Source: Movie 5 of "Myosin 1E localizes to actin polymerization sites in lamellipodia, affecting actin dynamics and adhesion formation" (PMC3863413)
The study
The authors express fluorescently tagged Myosin 1 motor proteins in cultured cells, mainly RPTPα+/+ mouse embryonic fibroblasts, film the cells as they spread on fibronectin-coated glass, and ask what Myosin 1E does in lamellipodia, the thin sheets at the spreading cell edge.

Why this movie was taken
It is one of a set in which Myosin 1E is filmed together with a second protein. Here the partner is CARMIL1, a negative regulator of actin capping protein that earlier work had proposed as a cargo of long-tailed Myosin 1s. The same region of a spreading cell is shown in three panels: mApple-Myosin 1E (red, left), EGFP-CARMIL1 (green, middle) and the merge (right), where overlap of red and green looks yellow. TIRF microscopy, which shows only the layer next to the glass; one frame every 2 s, printed clock 0 to 248 s. Scale bar 5 µm. The cell type is not given in this movie's caption; fibroblasts are inferred from the text.

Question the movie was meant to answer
Where are Myosin 1E and CARMIL1 in the spreading lamellipodium, and how do their distributions and intensities compare over time?

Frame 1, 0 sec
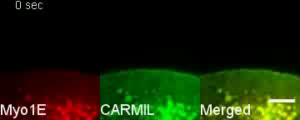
A cell spreading on fibronectin pushes its margin outward as a lamellipodium, a thin sheet driven by branched actin that grows at barbed ends against the membrane. Capping protein stops that growth. CARMIL1, known from other work to bind capping protein and help it leave barbed ends (PMC2897767), should favour elongation where it gathers. Myosin 1E is a single-headed motor whose head binds actin and whose tail binds membrane lipids, with an SH3 domain for protein partners, so it could link membrane to filaments or carry cargo to the edge. If CARMIL1 is such a cargo, the two should appear at the edge together and rise and fall in step.

At the start the cell has a smooth, convex margin facing bare substrate, consistent with an isotropically spreading edge, though one frame cannot show whether it is advancing. CARMIL1 fills the sheet diffusely and forms a thin, faint line at the margin. Myosin 1E is dim in the sheet with little edge enrichment, although block compression could hide a thin line. Further inside, both proteins share bright puncta and a dense cluster. These could be vesicles, membrane close to the glass, or actin-rich contacts: in this study's other movies, Myosin 1E spots coincide with actin-rich spots and with β3-integrin. The overlap shows shared location, not binding, and panel brightness cannot be compared as protein amount.

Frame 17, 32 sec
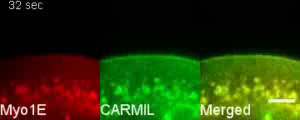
The cell is in steady protrusion: its margin advances nearly 3 µm in 32 s, a little over 5 µm/min, with no pause or retraction and little change in shape. Actin polymerisation along the whole front probably drives this, as in the fast, isotropic spreading known from fibroblasts on fibronectin.

CARMIL1 stays at the margin as it moves, and its thin line becomes clearer, as expected if it is repeatedly recruited to the advancing membrane, where it could keep barbed ends growing. Both proteins brighten in the sheet behind it, Myosin 1E by about three quarters and CARMIL1 by about two fifths. Myosin 1E outlines the margin only faintly by the end. So far the two rise together in the sheet but differ in edge enrichment, which neither supports nor rules out a cargo relationship.

Behind the sheet, puncta carrying both proteins multiply, and the front of the punctate zone shifts forward, leaving a puncta-poor zone about 4 µm wide. Puncta that can be followed stay almost where they formed while the margin leaves them behind, so the zone is mostly extended by new puncta appearing ahead. This suggests structures held to the substrate or sites of close contact more than carriers moving forward; a general approach of the cell to the glass could add to the brightening.

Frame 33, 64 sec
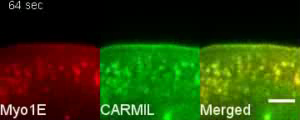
The cell keeps protruding without pause or retraction, but more slowly: the margin gains about 2 µm in 32 s, near 4 µm/min. CARMIL1 travels with it as a continuous line, consistent with sustained recruitment to the advancing membrane, while Myosin 1E still shows only a faint rim. In the sheet behind the margin both proteins continue to brighten, Myosin 1E more than CARMIL1.

The larger change lies behind the sheet. The zone of shared puncta advances by about 3.5 µm, faster than the margin, so the puncta-poor zone narrows to roughly 3.5 µm. The puncta themselves do not make this journey: individual spots of either protein typically last about half a minute without net movement over the glass, and new ones light up ahead as older ones fade behind. A forward-spreading wave of assembly and disassembly at fixed sites fits this better than vesicles carried to the edge. The spots might be short-lived, actin-linked contacts, though nothing here labels actin or adhesions.

Behind this zone Myosin 1E dims and loses its puncta, whereas CARMIL1 also becomes less punctate but stays diffusely bright. Settling of the cell body should brighten the rear, so it is not the main cause. The two proteins coincide closely in the puncta, but the unequal rear loss suggests that part of CARMIL1 is distributed independently of Myosin 1E.

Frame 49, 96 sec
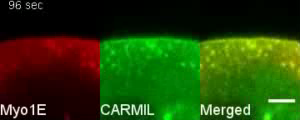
The wave of shared puncta reaches the front while the cell keeps spreading more slowly: the margin gains only about 1.3 µm in 32 s, near 2.5 µm/min. By about 86 s a cluster carrying both proteins lies just behind the central margin, so the puncta-poor zone has largely closed there. The cluster brightens in place, and puncta farther back fade where they stand, so the zone still advances by new assembly ahead and loss behind, with little movement of the puncta themselves. Nothing visible delivers them to the membrane.

Myosin 1E now forms a band about 5 to 6 µm deep that follows the curved front, with a dark interior behind it. CARMIL1 loses most puncta there too but keeps a strong diffuse signal, so lifting of the cell off the glass cannot easily explain the Myosin 1E loss alone. Myosin 1E may be concentrating on peripheral membrane or actin while a soluble CARMIL1 pool remains. Just behind the margin both proteins still brighten together, Myosin 1E by about a third and CARMIL1 by about a fifth. CARMIL1's marginal line persists but stands out less against this brighter sheet, and Myosin 1E remains a broad band more than a line.

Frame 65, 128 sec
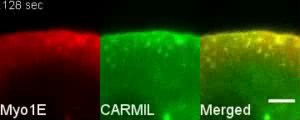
Protrusion slows a little further: the margin gains about 1.1 µm in 32 s, near 2 µm/min, without retracting. From about 112 s its smooth arc becomes slightly uneven, with a blunt bulge and shallow shoulder, so extension is probably less uniform along the front.

Myosin 1E brightens by about a third in the peripheral band while the dark interior follows the margin forward, keeping the band about 5 µm deep. Continued recruitment to front membrane or actin fits better than simple loss from the rear, although closer contact with the glass could contribute. CARMIL1's signal just behind the margin stops rising, peaking near 112 to 118 s and then slipping back, so the shared brightening of the sheet ends here and the merge shifts toward Myosin 1E.

Locally the two still coincide: both brighten strongly between about 90 and 118 s at a cluster beside the shoulder. The earlier central cluster begins to fade in CARMIL1 after about 112 to 118 s while Myosin 1E holds there against its rising surroundings. Both clusters stay fixed to the glass as the margin moves on, as do the puncta farther back, which fits local assembly and loss on shared membrane or actin better than transport.

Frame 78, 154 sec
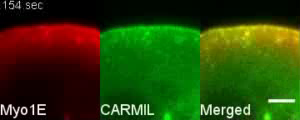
The cell keeps protruding and evens out its front: the margin gains about 1.2 µm in 26 s, near 2.7 µm/min, so the earlier slowing has not continued. The edge beside the bulge catches up, and by about 150 s the shoulder has merged into a smooth arc, probably because actin assembly there briefly outpaces its neighbours.

The cluster shared by Myosin 1E and CARMIL1 at the shoulder fades where it stands as that edge advances past it, CARMIL1 first, from about 130 s, and Myosin 1E from about 140 s. The two therefore do not leave together, as one intact carrier would; separate release or turnover at this site is more likely, though loss from the TIRF layer could contribute. Most puncta farther back also fade without clearly moving forward.

CARMIL1 again stands out as a marginal line as puncta thin, while its signal in the sheet just behind falls slightly. Myosin 1E holds its level there and shows a slightly clearer rim, although compression makes its abrupt sharpening after 146 s unreliable. Both proteins therefore occupy the edge, but Myosin 1E keeps its broad peripheral band while CARMIL1 also fills the interior.

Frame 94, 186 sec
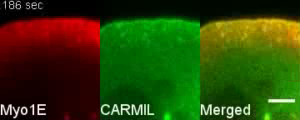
The cell keeps spreading without pause or retraction: its margin gains about 1.2 µm in 32 s, a little over 2 µm/min, so the slightly faster advance of the last interval was not the start of an acceleration. Continued actin assembly along the front probably sustains this.

CARMIL1 stays at the advancing membrane as a thin line, but its signal in the sheet behind continues to fall slightly. Myosin 1E still fills a peripheral band about 5 µm deep, whose rear boundary moves forward with the margin, and its brightness has reached a plateau. Because depth and level are both maintained as the sheet extends, Myosin 1E is probably exchanging on and off front membrane or actin.

A persistent shared punctum stays nearly in place while the margin moves from about 2.5 to 4 µm ahead of it. The earlier central cluster fades by 164 s, and other puncta appear nearer the edge from about 170 s. This favours turnover or local appearance over steady forward co-transport, although faster carriers could be missed.

Deep behind the band, two rounded patches have become distinctly poor in CARMIL1, probably where an organelle excludes the diffuse pool or the membrane lies farther from the glass.

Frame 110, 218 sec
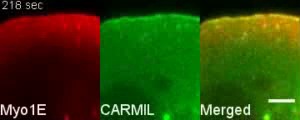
The cell keeps spreading but slows again: its margin gains about 0.5 to 1 µm in 32 s, near 1.5 µm/min on average. From about 196 s one sector runs slightly ahead as a blunt bulge beside a shallow shoulder. The lagging edge stops almost completely after about 210 s, while the bulge and its far flank still creep forward. Actin assembly is therefore probably uneven along the front again, and at the lagging edge it may be just balanced by membrane tension or retrograde flow, neither of which is visible here.

CARMIL1 remains a thin line along both the bulge and the lagging edge, and it stands out clearly at 218 s as puncta thin. Its presence at the membrane thus does not by itself set protrusion speed. Myosin 1E keeps its broad band, slightly dimmer than before, with the dark interior still following the margin.

Behind the bulge, Myosin 1E spots become visible from about 208 s, with weaker, fading CARMIL1 spots nearby. The match between the two in puncta is now much looser than in the first minute, which suggests unequal loading of shared sites, although compression distorts the Myosin 1E spots and sharpens them abruptly. No steady co-movement to the edge is visible.

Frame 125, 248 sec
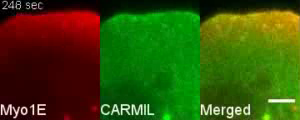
The cell evens its front again: the crest of the sector that had run ahead gains only about 0.3 µm in 30 s, while the lagging edge beside it and the far flank of the bulge each gain about 0.7 µm, so the lagging edge becomes a second blunt bulge. Around 228–232 s a small notch separates them, because both flanks move past a spot that stands still; it then becomes shallower, leaving a slight dip by 248 s. The second bulge seems to slip back by up to 0.2 µm between 232 and 238 s, near the limit of what can be resolved, before advancing again. Actin assembly is probably shifting locally along the edge.

CARMIL1's marginal line is harder to follow around the notch, then traces the edge again. Myosin 1E keeps its broad band, brightest behind the far flank of the first bulge, yet the dimmer second bulge advances as much, so local abundance does not simply follow protrusion speed. Spots there fade without visible delivery to the edge.

The dark interior partly refills: deep in the cell Myosin 1E rises by about 40% and CARMIL1 by about 20%, while the band barely changes. A rise in both suggests closer contact with the glass or a thicker layer there, though a change in background light could contribute.

Across the movie, both proteins occupy the advancing edge and share many early puncta, but their later distributions diverge. This argues against lasting co-accumulation, without excluding binding or transport of a CARMIL1 subset.

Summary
The cell spreads by building a lamellipodium, probably by actin assembly against the membrane, where CARMIL1 could favour growth by restraining capping protein. Its margin advances about 11 µm in 248 s without sustained retraction. Protrusion slows unevenly, from about 4–5 µm/min in the first 64 s to 2–3 µm/min until 186 s, then to about 1–1.5 µm/min. The early front is a smooth arc; bulges and dips form and even out from about 112 s.

Myosin 1E reorganises most. It starts in an inner cluster and in puncta shared with CARMIL1. The punctate zone reaches the margin by about 86 s, but individual puncta stay fixed to the glass: new ones form ahead as old ones fade. From about 96 s Myosin 1E forms a peripheral band, roughly 5 µm deep, that follows the margin, brightens until about 130 s and then holds, while the interior darkens and partly refills at the end. CARMIL1 keeps a thin marginal line and a diffuse signal throughout the sheet while its puncta thin. Myosin 1E is therefore probably retained or exchanged on front membrane or actin, whereas CARMIL1 also keeps a pool elsewhere.

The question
The movie answers this partly. It shows the locations well: both proteins occupy the advancing edge and many of the same puncta, most closely at 32–64 s. CARMIL1 forms a narrow marginal line plus diffuse interior signal, whereas Myosin 1E becomes a graded peripheral band with a dark interior (128, 186 and 218 s). Behind the margin their intensities first rise together, Myosin 1E about fourfold and CARMIL1 about twofold by 112–118 s. They then part: CARMIL1 falls by about a fifth by 218 s while Myosin 1E stays near its plateau, and the match between their puncta loosens. Fixed puncta, and a cluster that CARMIL1 leaves before Myosin 1E, give no sign of Myosin 1E carrying CARMIL1 to the edge. Binding, or transport of a subset too fast or faint to follow, remains untested. Compression, unknown display scaling and a single cell prevent reliable quantification.

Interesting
1. Shared puncta advance as a wave although each stays in place (16–96 s), and protrusion slows as the wave nears the margin. In this study's other movies Myosin 1E spots are also fixed and overlap actin-rich spots and β3-integrin but not visibly paxillin. In other cells, including mouse embryonic fibroblasts, actin waves on the ventral surface engage integrins, and in U2OS cells the integrins within them stay stationary (PMC3206032). The fixed positions are clear; that these are early actin–integrin contacts is a guess. Actin, integrin and vesicle-fusion reporters, with and without Arp2/3 inhibition, would test it.

2. Myosin 1E keeps a similar band depth while the sheet advances. A lipid domain, actin density or closeness to the glass could set it. I am confident of the band, not its cause. A membrane marker, a lipid sensor, photobleaching, and head or tail mutants would separate these.

3. A CARMIL1-rich spot stays fixed deep in the cell throughout the movie, while front puncta turn over. Myosin 1E at this spot fades until about 130 s and then partly returns, as does the interior around it. It could be an adhesion-linked structure, a stalled endosome or an aggregate. Its persistence is clear, its identity unknown. Paxillin, clathrin and endosome markers, plus photobleaching, would distinguish these.

